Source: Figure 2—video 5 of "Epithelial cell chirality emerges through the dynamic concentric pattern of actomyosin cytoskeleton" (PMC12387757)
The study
The authors culture isolated human Caco-2 epithelial cells (colorectal carcinoma line) sparsely on collagen-coated glass, film the nucleus, cytoplasm and cytoskeleton, and use inhibitors and siRNA to test what actin, microtubules and myosin do in left-right asymmetric behaviour of single cells.

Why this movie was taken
It belongs to a set of inhibitor tests. The cell was treated with SMIFH2 (40 µM in the figure), used to inhibit formins, which regulate actin polymerization; the drug was added about 40 min before imaging. Left: differential interference contrast (DIC). Right: Lifeact-RFP, labelling F-actin (red), spinning-disk confocal, maximum projection of 7 planes 0.5 µm apart. The line with two end dots (red left, yellow right) appears to be the tracking overlay; the methods tracked two nucleoli by hand. One image every 15 min; printed clock 0 to 420 min, though whether 0 is the start of imaging is not stated. Scale bar 20 µm.

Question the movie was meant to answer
With SMIFH2 present, how is F-actin arranged, and does the nucleus change its orientation over time, and if so how?

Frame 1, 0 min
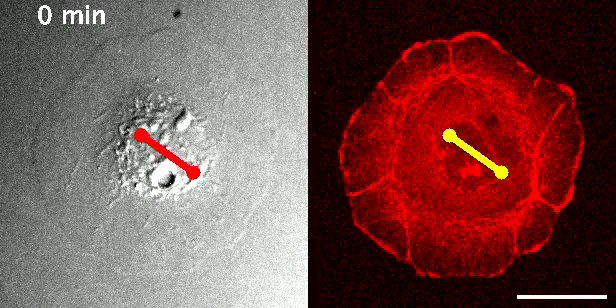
A single Caco-2 cell has spread on collagen into a thin, roughly round sheet about 54 µm across, with no neighbours to polarise it. Its thick centre holds the nuclear region, a large vacuole and a smaller vesicle amid granular cytoplasm in DIC, surrounded by smooth, flat lamella. In other spread cells, formins elongate actin filaments into radial fibres from adhesions near the edge, while myosin II gathers filaments into transverse arcs and pulls on both. Such a network can exert a twist, in some cells with a consistent handedness, and it could turn the nucleus. SMIFH2 tests whether formin-dependent actin assembly is needed, although it also inhibits some myosins (PMC8121067), so an effect would not point to formins alone.

After SMIFH2 treatment, the cell still keeps an organised F-actin network. Lifeact marks a scalloped cortical rim, a few widely spaced radial bundles, and a roughly polygonal inner belt of arcs that they join. The rim bows outward between bundles, probably because they anchor or hold back the edge where they meet it. Inside the belt, actin is mostly diffuse, with a small bright patch near the vacuole. Lifeact is excluded from a broken-up central area rather than one clean disc, so the cell may have two nuclei or a lobed one. The hand-tracked line crosses this area and sets its starting orientation, but its ends are not on nucleoli I can identify. One frame cannot show whether it turns, and without an untreated cell I cannot say which features the drug caused.

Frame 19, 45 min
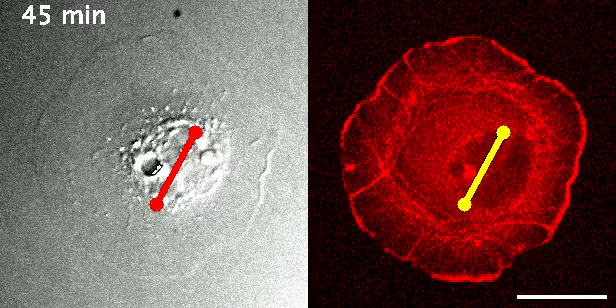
With SMIFH2 present, the nuclear region and the cytoplasm around it are turning clockwise as displayed. The large vacuole moves from one side of the centre to the next while the smaller vesicle swings down the opposite flank; the axis joining them turns about 65° in 45 min, by roughly 36°, 15° and 15° per interval, so the turn slows after the first step. The hand-tracked line turns further, about 83°, but its ends advance in equal straight steps from 0 to 30 min, so the 15-min angle was probably filled in. The line also lengthens by about a quarter and its ends reach the granular margin, so the marked points may have shifted; its length alone is not evidence of nuclear deformation. Lifeact-dark areas flank the line, which fits more than one nucleus or lobe.

The cell does not spin as a whole: its outline stays in place, and one radial bundle keeps its rim attachment throughout. The others remodel; the long bundle opposite is lost, and the belt there rounds into concentric arcs. At 30 min a curved bundle runs from the rim into the belt. Such sideways-lying filaments could turn contraction into torque on the central cytoplasm, but Lifeact cannot show force, and microtubule motors could also contribute. SMIFH2 has therefore not abolished rotation here.

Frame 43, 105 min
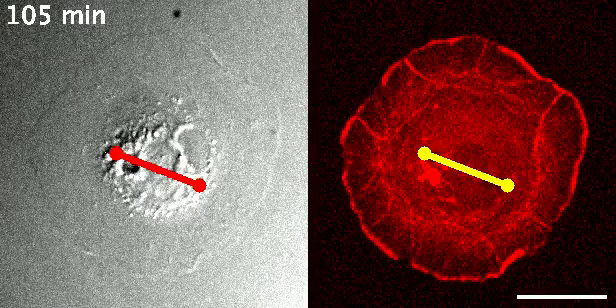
With SMIFH2 present, the nuclear region continues clockwise: the tracked line turns about another 83°, for roughly 166° since clock 0. Most of that falls between 60 and 90 min, about 50°, although the 75-min position lies on a straight path between its neighbours and adds no independent rate. The turn therefore has not run down steadily. By 90–105 min a smooth round body, dark for Lifeact, stands out on one side of the line and a second dark area on the other, so the cell probably has two nuclei, or one deeply lobed nucleus, with the line running between them.

The large vacuole no longer keeps pace with the line: it stays on the same flank while the line's trailing end passes it. The line therefore probably slips past some cytoplasm, or its marks overshoot the real turn; the vacuole does not move with it as one block.

The cell outline still does not rotate, though its actin remodels. By 75 min a long bundle runs from the rim almost tangentially along the belt, its inner end offset clockwise, and it persists to 105 min. Contraction along such a bundle could contribute torque, or the flow could have bent it. The perinuclear Lifeact patch moves clockwise around the centre and is larger at 105 min, so the actin-rich material beside the nuclei joins the turn.

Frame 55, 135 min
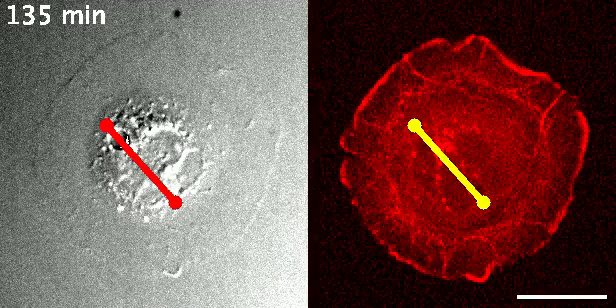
With SMIFH2 present, the nuclear region continues clockwise: the tracked line turns about 27° in 30 min, bringing its total to roughly 193° since clock 0, clearly slower than in the 60–90 min stretch. The line's ends move in equal steps, so no change of speed can be read within this interval. The line also lengthens by about 15% and its midpoint shifts some 4 µm; one end now lies at the granular margin beside the vacuole, so displaced marking is as likely as tilt or drift of the nuclei. The large vacuole, which had lagged, now moves clockwise beside that end by a similar or slightly larger angle, so its coupling to the nuclei is not constant.

The actin network remodels around this motion. The long tangential bundle still reaches along the belt at 120 min, but by 135 min only a shorter, angled segment near the rim stands out, and the rim there becomes discontinuous. Turning continues while that bundle dims, although it may not be lost. On the opposite side the edge becomes notched, suggesting local retraction or renewed protrusion. The perinuclear Lifeact patch breaks into scattered puncta and shifts clockwise toward the vacuole while turning continues, so a compact patch is not required.

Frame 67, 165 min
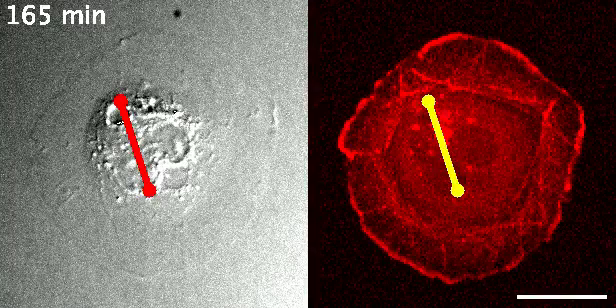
With SMIFH2 present, the nuclear region keeps turning clockwise: the tracked line moves about 24° in 30 min, for roughly 216° since clock 0. The average is close to that of the previous half hour, so the turn has not stopped, but the line's ends move in equal steps and cannot show how steady it was. Two rounded bodies are clearer in DIC and dark for Lifeact, one on each side of the line, and the one with a prominent nucleolus-like spot has come round to the flank; this supports a pair of nuclei turning together. A smaller smooth compartment lies between them near the trailing side. The large vacuole moves clockwise by only about 13°, again lagging the line.

Meanwhile, the actin belt becomes more angular, with straighter bundles meeting at corners, some linked to the rim by short radial bundles. The tangential bundle that had dimmed is again distinct, so its fading was brief. This layout suggests tension between anchored points, though Lifeact cannot measure it. The notched edge first smooths, then one sector loses bright rim and becomes concave beside a pointed corner, while the rim nearby bulges outward. Local edge remodelling thus continues without interrupting nuclear rotation.

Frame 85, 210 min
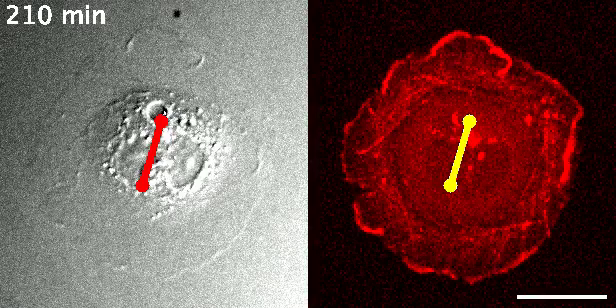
With SMIFH2 present, the nuclear pair still turns clockwise, though by less than the tracked line suggests. The line moves about 12°, 16° and then 6°, reaching roughly 250°. Between 180 and 195 min it also shortens by a quarter, one end jumping about 9.5 µm inward while the other moves 2–3 µm. The two nuclei, now plain on either side with nucleolus-like spots inside, and the vacuole shift only about 3 µm or less over that step. The jump is therefore mainly a re-placed mark, not a nucleus tilting or contracting. The large vacuole ends the interval further clockwise beside the leading end of the line, supporting a real turn and partial coupling.

The rim breaks into bright, hooked lobes at 180 min, smooths by 195 min, then becomes lobed again by 210 min, suggesting repeated local protrusion and folding or retraction. F-actin assembly at the edge therefore probably remains active, perhaps through Arp2/3. Inside, the straight belt bundles fade or fragment on one flank while a long oblique bundle stands out on the opposite one. The perinuclear Lifeact patch briefly reforms next to the vacuole, then disperses; it too has been carried clockwise around the nuclei since the start.

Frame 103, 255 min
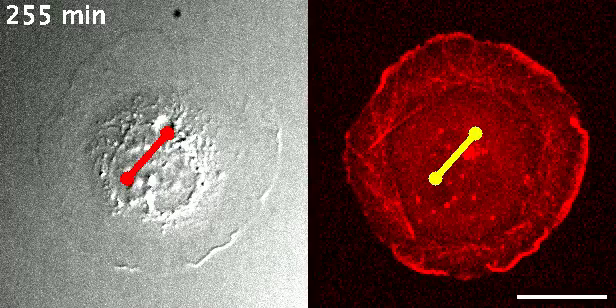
With SMIFH2 present, the nuclear pair still turns clockwise, on average more slowly than before: the tracked line moves about 25° in 45 min, reaching roughly 277° since clock 0. The apparent evenness should not be read as steady torque, because both ends travel in straight lines by equal steps, as filled-in positions would; moving along straight paths also shortens the line, so its lower length is no sign of deformation. The nuclei themselves give independent support: the one with the prominent nucleolus-like spots swings from the flank toward the trailing side. The vacuole moves clockwise by a similar 20–25° beside the leading end as its outline shrinks, so it is again well coupled.

The lobed edge mostly smooths by 225 min and the cell rounds up in outline without obvious change in spread size; a brief fold at 240 min is gone by 255 min. The oblique bundle and a straight bundle on the same flank keep their positions while the nuclei turn, then look shorter or fainter, so this peripheral framework does not co-rotate. Residual torque may be weaker than at the start, or resistance greater; these images cannot separate the two.

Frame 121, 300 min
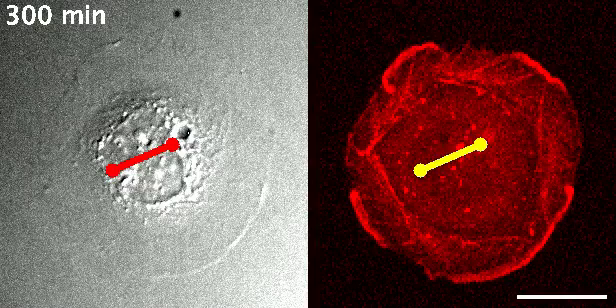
With SMIFH2 present, the nuclear pair keeps turning clockwise: the tracked line moves about 25° in 45 min, reaching roughly 301° since clock 0. Its ends still move in equal straight steps, so only the average is informative. The cell's own structures agree with it: two nuclei with several nucleolus-like spots each are now well resolved on either side of the line, and the axis between them turns by about 25°. The shrunken vacuole beside the leading end moves clockwise by nearly 30°, supporting close local coupling.

F-actin changes more visibly than the rotation does. The rim is nearly continuous at 270 min, then by 300 min breaks into separate bright lobes with hooked ends, so the edge again alternates between smooth and lobed. The belt becomes polygonal again as straight bundles appear on several sides, probably under tension. Two bundles keep meeting at a corner near the rim, so their earlier fading was not a lasting loss. Neither the edge nor these bundles follow the nuclei. Whether the nuclei sped up or slowed briefly as the actin rearranged cannot be told at this sampling.

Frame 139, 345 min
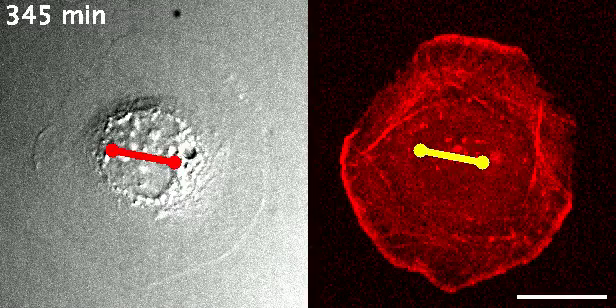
With SMIFH2 present, the nuclear pair speeds up: after 315 min the tracked line turns about 14° per 15 min, against 7–8° before, reaching roughly 336° since clock 0. The two nuclei and the cleft between them turn with it, and the shrunken vacuole beside the leading end swings the same way by roughly 25°, so the faster turn is not only a feature of the line. The line's midpoint moves less than 1 µm, so this is turning in place. The slow phase was therefore not a progressive loss of drive.

The separate hooked lobes give way to a broader lamella with a nearly continuous rim by 315 min, crossed on one flank by fine radial filaments; the outline then becomes angular. A straight bundle brightens along the belt beside the leading end, with spiky filaments fanning outward from it to the edge. On another flank the belt thickens and runs into an oblique bundle ending near a pointed corner of the rim, while the bundle that met it there fades. This reorganisation could increase torque or ease resistance, but one coincidence cannot establish cause.

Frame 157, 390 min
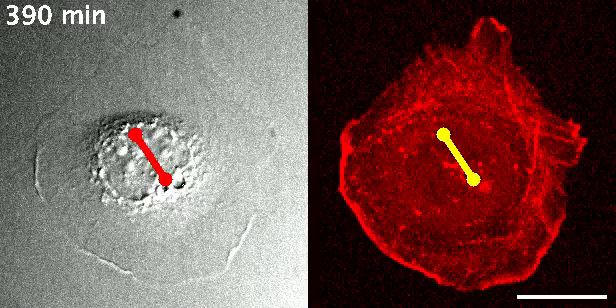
With SMIFH2 present, the nuclear pair keeps turning clockwise at about 14–18° per 15 min by the tracked line, reaching roughly 381° since clock 0. The vacuole beside the leading end swings by about 45°, nearly the same as the line over this interval, so coupling there is tight. The line shortens by about 13%, but from 360 min its ends move along straight paths in equal steps, which by itself shortens it; the nuclei show no matching contraction. The total rests on the line, which earlier ran ahead of the vacuole, so it is safer to say that the nuclei have turned about once. A diffuse Lifeact spot coincides with the vacuole to within about 1 µm and moves with it, perhaps actin around it or reporter within it.

One side of the lamella splits into two lobes by 375 min, and one retracts, leaving a narrow protrusion. The adjacent flank extends a second protrusion crossed by radial bundles, while the opposite edge stays smooth. The oblique bundle I linked to the faster turning becomes diffuse without slowing the nuclei, so it is not needed to sustain that pace; the arc on the protruding flank could contribute instead.

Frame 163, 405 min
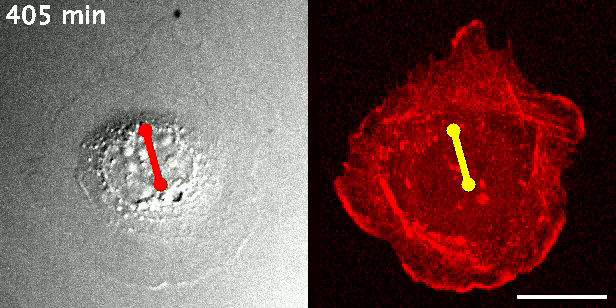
With SMIFH2 present, the nuclear pair keeps its faster clockwise pace: the tracked line moves another 18° or so, reaching about 399° since clock 0 by the line, while its midpoint shifts only about half a micron. The vacuole and the Lifeact spot on it follow by roughly 15–17°, a close match within tracking error, so the turn is real and local coupling remains strong.

The previously smooth flank reorganises abruptly. Its continuous rim splits into two lobes separated by a notch, while a thick, bent actin bundle appears several microns inside them. Rim actin may have folded or flowed inward as new lamella formed outside, although filaments could also have bundled in place. On the opposite flank, the spiky protrusion rounds into a broad lobe with a bright edge. SMIFH2 therefore has not prevented rapid formation of thick F-actin bundles. Since the nuclei were already turning this fast, the new bundle cannot have started the acceleration, though it could help sustain it.

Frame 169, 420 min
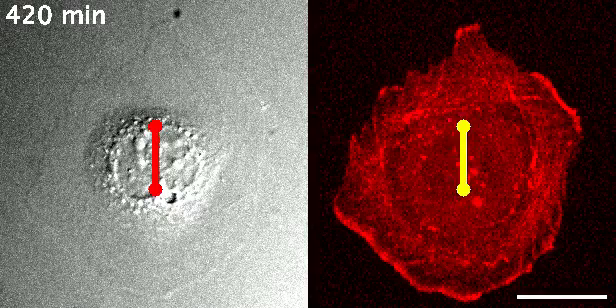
With SMIFH2 present, the nuclear pair keeps turning clockwise: the tracked line moves about another 15°, while its midpoint shifts only about half a micron. The vacuole and the Lifeact spot on it follow by 10–11°. The difference is only a few degrees, too small to call a loss of coupling.

The thick bent bundle has disappeared within 15 min, and the two lobes outside it have merged across the notch into one continuous, nearly straight rim. So brief a life fits a transient fold or ruffle of edge actin better than a stable contractile cable, making my suggestion that it sustained the turning less likely. On other flanks, fine concentric arcs now curve around the nuclei, so circumferential F-actin remains or re-forms.

Across 420 min the line has turned roughly 415°, always clockwise. The nuclei and the vacuole have come round by about one turn, somewhat less than the line, because they lagged it during the first hours; since about 165 min all three agree. The F-actin remodelled repeatedly meanwhile. SMIFH2 therefore abolished neither the rotation nor its consistent direction in this cell; this movie has no untreated cell against which to judge its speed.

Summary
In this SMIFH2-treated Caco-2 cell, the nuclear region turned clockwise as displayed throughout, while the cell outline did not turn with it. The cell appears to have two nuclei, or one deeply lobed nucleus, and the tracked line runs between them. The line turned about 415° in 420 min; the nuclei and the large vacuole came round by about one turn, lagging mainly before 165 min. Turning was fast at first (about 65° in 45 min by two vacuoles, 83° by the line), averaged only about 8° per 15 min by the line from 195 to 315 min, then recovered to about 14–16°. The line's ends move along straight segments between a few positions (about 0, 30, 60, 90, 135, 180, 195, 315, 360 and 420 min), so only these averages carry information on speed.

F-actin remodelled around it. The cell began with a scalloped rim, sparse radial bundles and an inner belt; the edge then alternated between lobed and smooth, and belt bundles formed and vanished. A perinuclear Lifeact patch travelled clockwise with the nuclei. By 420 min the outline was angular, with a pointed protrusion and fine arcs around the nuclei. In other spread cells, myosin-driven actin networks can swirl and exert torque. A similar drive is plausible here, but no single visible bundle was needed, and microtubule motors were not tested.

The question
The nuclear region clearly changes orientation with SMIFH2 present: it rotates persistently clockwise as displayed. The direction does not rest on the line alone, since the vacuole, the smaller vesicle, the Lifeact patch and the nuclei all go the same way round. F-actin keeps a bright rim and a circumferential belt, with few radial bundles at 0 min, a nearly round edge at 255 min and an angular, protrusive one at 345–420 min.

The movie answers what happens in this cell clearly, but the drug's effect only partly. An untreated cell in the study's Video 1 turned the same way, by about 590° in 420 min by its tracked line, so this cell was slower, but one cell of each cannot show that the drug slowed it. There is no proof of formin inhibition, and SMIFH2 also inhibits non-muscle myosin IIA and arc flow (PMC8121067). It shows that rotation persists, not that formins are dispensable.

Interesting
1. Turning speed varied several-fold between stretches without reversing. Torque or resistance may fluctuate while the source of direction stays fixed. The slow stretch and later recovery are fairly certain; finer changes are not resolved, and the cause is unknown. Myosin II and microtubules could be imaged alongside F-actin, with every frame tracked and actin flow measured against nuclear speed across many cells.

2. The cell probably carries two nuclei that turn as a pair. This might make it harder or easier to turn than a cell with one. I am fairly confident of two nucleus-like bodies with nucleolus-like spots, but not of full separation. The line's length changes, from about 14 to 23 and back to 14 µm, are better explained by shifted marks and filled-in positions than by nuclear deformation. A chromatin marker in 3D would decide.

3. The vacuole followed the nuclei unevenly: it stalled on one flank between 45 and 105 min while the line moved on, then moved almost with it later. The cytoplasm may couple to the nuclei through a changing cytoskeletal linkage, although some of the early gap may come from the line's marks. I am moderately sure of the slip. Tracking labelled organelles at different radii, with and without LINC-complex disruption, would test this.

